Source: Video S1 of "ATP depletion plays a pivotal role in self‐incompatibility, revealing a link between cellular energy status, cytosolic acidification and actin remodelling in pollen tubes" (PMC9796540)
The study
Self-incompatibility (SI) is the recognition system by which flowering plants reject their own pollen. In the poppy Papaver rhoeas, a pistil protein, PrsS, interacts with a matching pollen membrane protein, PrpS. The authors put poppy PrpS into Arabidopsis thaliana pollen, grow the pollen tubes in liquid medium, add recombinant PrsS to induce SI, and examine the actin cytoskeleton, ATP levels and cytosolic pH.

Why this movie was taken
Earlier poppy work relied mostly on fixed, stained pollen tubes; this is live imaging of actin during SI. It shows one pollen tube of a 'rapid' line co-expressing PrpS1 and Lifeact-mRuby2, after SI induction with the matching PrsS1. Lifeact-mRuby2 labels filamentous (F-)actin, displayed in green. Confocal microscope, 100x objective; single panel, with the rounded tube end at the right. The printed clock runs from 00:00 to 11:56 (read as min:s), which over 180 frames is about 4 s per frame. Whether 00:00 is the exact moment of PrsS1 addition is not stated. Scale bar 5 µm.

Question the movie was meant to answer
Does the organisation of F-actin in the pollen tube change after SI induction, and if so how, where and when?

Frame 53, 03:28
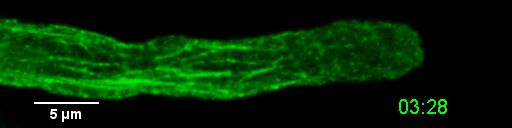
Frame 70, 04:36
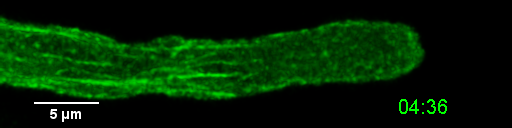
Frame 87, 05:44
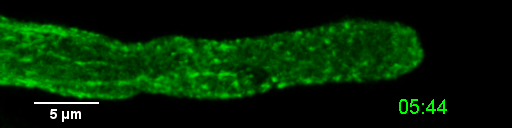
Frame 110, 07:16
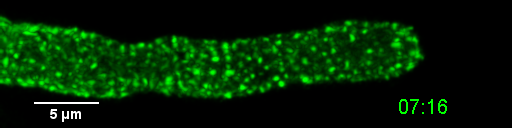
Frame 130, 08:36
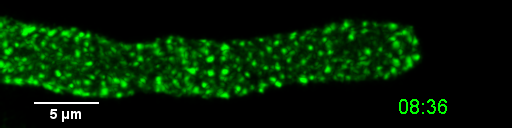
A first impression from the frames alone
Actin collapse starts in the front shank and spreads asymmetrically, reaching the distant apex before the adjacent waist and rear. Seen: foci mature first just ahead of the waist (about 05:52-06:04), appear through the subapex and apex by about 06:00-06:16, reach the waist near 06:20 and the rear near 06:50. At 06:28 the front half is punctate while the rear still holds filaments. The apex is farther from the start than the waist but converts at least as early. Inference: a signal spreading evenly from one point would not give this order. Either the front is more sensitive (for example lower pH, higher calcium or more ADF activity), or something is carried forward with the tipward slide of fragments still running at that time. The notes give the times but not what this asymmetry implies.

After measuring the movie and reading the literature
Actin clumps form at pollen tube front first
In this one Arabidopsis pollen tube given a poppy-style self-rejection signal, actin cables turned into dots across the front 19 µm about 45-55 seconds before the rear, an order already reported in outline; the claim that the far tip changes before the nearer waist did not hold up.

One claim fails first: the far apex does not measurably change before the nearer waist. Their times are indistinguishable in all 8 analysis variants. The test that would establish cause, pH and actin along the same tube, cannot be run on these files.

What stands is broader. During poppy-type self-incompatibility actin cables break and gather into dots. In this one tube the front reaches a quarter of its change at frames 90-92 and the rear at 102-103, a delay of 44-56 s across levels, excluding zero in 8 of 8 variants. Smaller windows gave weaker support: rear against apex at half-rise excluded zero in only 1 of 4. Brightness is steady, and the authors print this tube as a maximum projection, making focus drift unlikely.

The start is a zone, 6-19 µm behind the tip, converting almost together, not a point source. The apex trails it by 20-24 s at quarter-rise (4 of 4 variants), but at half-rise the intervals include zero. Tipward carriage is unlikely: texture is nearly still.

The likeliest explanation, inferred, is pH. In another tube the paper shows 5 and 15 µm acidifying together and 30 µm about a minute later. My decoding of Video S4, one tube, gives a similar shape: the first 20 µm passes pH 6.2 at 135-180 s, farther back 210-240 s. Dots form near pH 6.0-5.8. Some facts sit badly with pH alone: the acid apex is not first, S4's slowest point is 26 µm rather than the farthest, and that tube acidifies earlier than this tube makes dots. Filament supply may explain the apex, but Figs S3 and S4 show strong apical actin. Calcium may contribute.

By eye, two of two other rapid-line series agree on front before rear: Fig. 6b and Fig. S3. The slow-line stages in Fig. S4 show no such order. No other movie shows actin, so nothing wider than this tube is measured.

The order is not new. Wang et al. 2020, which I opened, says small foci were first visible close to the tip at about pH 6.0 and later throughout. The source paper pictures it for this tube in Fig. S2a without comment. Left over are a measured delay and a tentative start zone behind the apex, from one tube. Kymographs from the existing dual-sensor line would decide whether that zone is general.

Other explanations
1. Calcium first in front (about 35% as contributor; may act with pH). For: Wang 2020 text reports raised calcium in the tip region, reaching shank by 8 min. Against: its large shank rise is from 10 min, after conversion here. Untested here.
2. Filament or actin-binding-protein supply sets the start zone (about 35% for the apex lag). For: start zone is where bundles end, apex dim. Against: in Fig. S3 early and late dots are strong at the apex, and slow-line Fig. S4 has a bright apex at stages 2-4. Untested.
3. A signal travelling from one point at unequal speeds (about 8%). Against: onset over 6-19 µm is nearly simultaneous.
4. Fragments carried tipward (about 3%). Against: drift near zero or far too slow.
5. Focus or section drift (about 5%). Against: the same tube is printed as a maximum projection and brightness is steady; the movie file itself is not labelled as a projection.
6. Leftover rear filaments or brightness masking dots (about 15% for part of the delay). Rear filaments are visible at 06:20-06:28, so some delay is real.

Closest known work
PMC7178406 (Wang 2020, text opened; its figures and movie not viewed). Same: rapid line, pH and actin in one tube; at 4 min, about pH 6.0, 'small F-actin foci started to be visible in the region close to the tip', and by 7 min large foci were throughout. Differs: no position-time measurement, no apex or waist comparison. Left as new: only a measured delay (44-56 s, one tube) and a tentative start zone behind the apex.
PMC9796540 (source, opened): tip-first acidification, threshold, and pictures of the order without comment.
PMC13098185 (passages opened): fairly uniform cytosolic oxidation along the tube; no actin order in the passages read.
PMC3695568, PMC11530775, PMC13017929: seen in search results only.

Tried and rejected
First onset script crashed. Absolute-threshold onset unstable, giving frame 71 in some columns; set aside. Narrow 50-px windows gave wide intervals, particularly at 50% rise, so larger regions were tested; I report both. Searches for other reports of spatial order found only Wang 2020.

